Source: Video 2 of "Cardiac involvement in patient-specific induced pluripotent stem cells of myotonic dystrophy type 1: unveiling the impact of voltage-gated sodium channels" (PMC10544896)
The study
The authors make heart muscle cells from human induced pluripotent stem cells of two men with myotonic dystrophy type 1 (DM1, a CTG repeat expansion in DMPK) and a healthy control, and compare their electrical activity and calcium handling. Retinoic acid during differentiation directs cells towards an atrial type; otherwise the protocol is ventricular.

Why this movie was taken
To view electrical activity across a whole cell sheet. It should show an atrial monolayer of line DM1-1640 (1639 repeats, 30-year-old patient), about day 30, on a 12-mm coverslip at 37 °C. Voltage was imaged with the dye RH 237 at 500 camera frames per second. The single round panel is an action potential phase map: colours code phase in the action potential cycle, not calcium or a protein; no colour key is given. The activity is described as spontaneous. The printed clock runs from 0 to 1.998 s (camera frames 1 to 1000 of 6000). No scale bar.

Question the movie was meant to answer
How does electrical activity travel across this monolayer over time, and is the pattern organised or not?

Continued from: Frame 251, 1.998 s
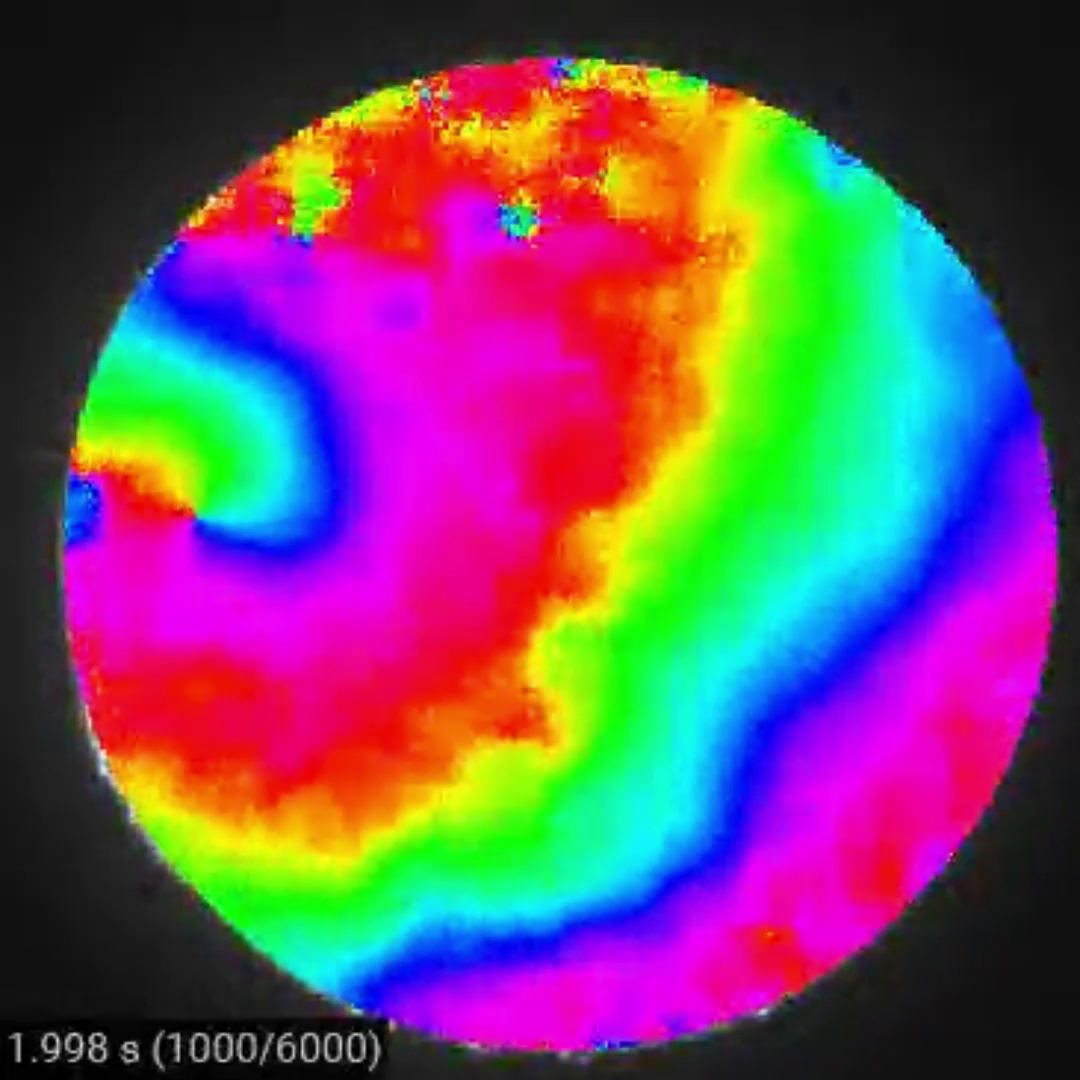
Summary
Atrial-type heart muscle cells normally pass depolarising current through gap junctions, while refractoriness stops a wave from turning back. In this sheet, excitation instead circles continuously as one clockwise spiral wave. At 0 s, a curled band already ends inside the tissue near one margin, so the movie misses how it began. Cells at that margin lead at first, and excitation spreads inward from them. The front apparently stalls in a marginal pocket around 72–168 ms, then breaks out and re-excites the interior by 264 ms. The next wave therefore follows its predecessor after only about 0.33 s; later waves follow after about 0.44, 0.41 and 0.42 s, or 2.3–2.5 turns per second. Each turn, the front meets the nearest margin and divides. A short arm stays on the tip and re-enters the pocket; the rest crosses the sheet and dies at the far margin. If the disc spans 12 mm, conduction is mostly 1–2.5 cm/s, slow for heart tissue. This probably gives pocket cells time to recover. The early wave travelled almost as fast as the others, so most cells probably recover within 0.33 s, leaving slack in the later rhythm. Re-entry continues at 1.998 s, nearly five turns after the start.

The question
Activity travels as a rotating spiral around a nearly fixed tip close to one margin, sending one wave outward per turn. It is organised and regular after its first short cycle, but abnormal: re-entry rather than waves from a visible pacemaker. For these two seconds, the movie answers the question clearly. The front at 400 ms is back where it was at 72 ms; closely similar states at 606 ms, 1.032, 1.480 and 1.896 s, and repeated breakouts at 696 ms, 1.152, 1.590 and 1.992 s, show that rotation repeats. How re-entry began, whether it lasts through the remaining recording, and whether DM1 causes it remain unanswered; that needs control sheets and replicates. In other work, atrial sheets from human embryonic stem cells also held stable rotors after rapid pacing, cycling in about 0.31 s at about 3 cm/s (PMC5509676), so re-entry alone does not identify DM1. Paced DM1 sheets with long repeats did conduct more slowly than control (PMC7844414). Speeds here are approximate without a scale bar.

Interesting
1. The tip stays 1.5–2 mm from the margin, circling within a few tenths of a millimetre and drifting about 0.3 mm toward the margin over the clip. It may be held by poorly coupled cells or the nearby margin, or have a naturally stable core. The small movement is fairly certain; its cause is a guess. Staining that spot for connexins and fibroblasts, or pacing to dislodge the tip, could test it.

2. Conduction is faster beyond the pocket (about 2–3 cm/s) than near the centre or lower margin (about 1.1–1.2 cm/s), and the same map of fast and slow tissue returns with every wave, even after the short cycle. Lasting differences in coupling or alignment are therefore likely, with recovery adding little. Pacing slowly from several sites and then imaging connexins and sarcomeres would test this.

3. The margin beside the pocket behaves oddly twice. Its cells lead at the start, with a brief counter-rotating phase convergence until about 250 ms; from about 1.44 to 1.80 s a strip some 1 mm long there holds its phase and appears to skip a cycle. An early marginal excitation would explain the short first cycle, and poorly coupled cells the later one, but phase is unreliable at the recording's start and where voltage changes little. The short cycle is well supported because it appears across the whole sheet; its cause is not. Raw voltage traces from that margin would test it.

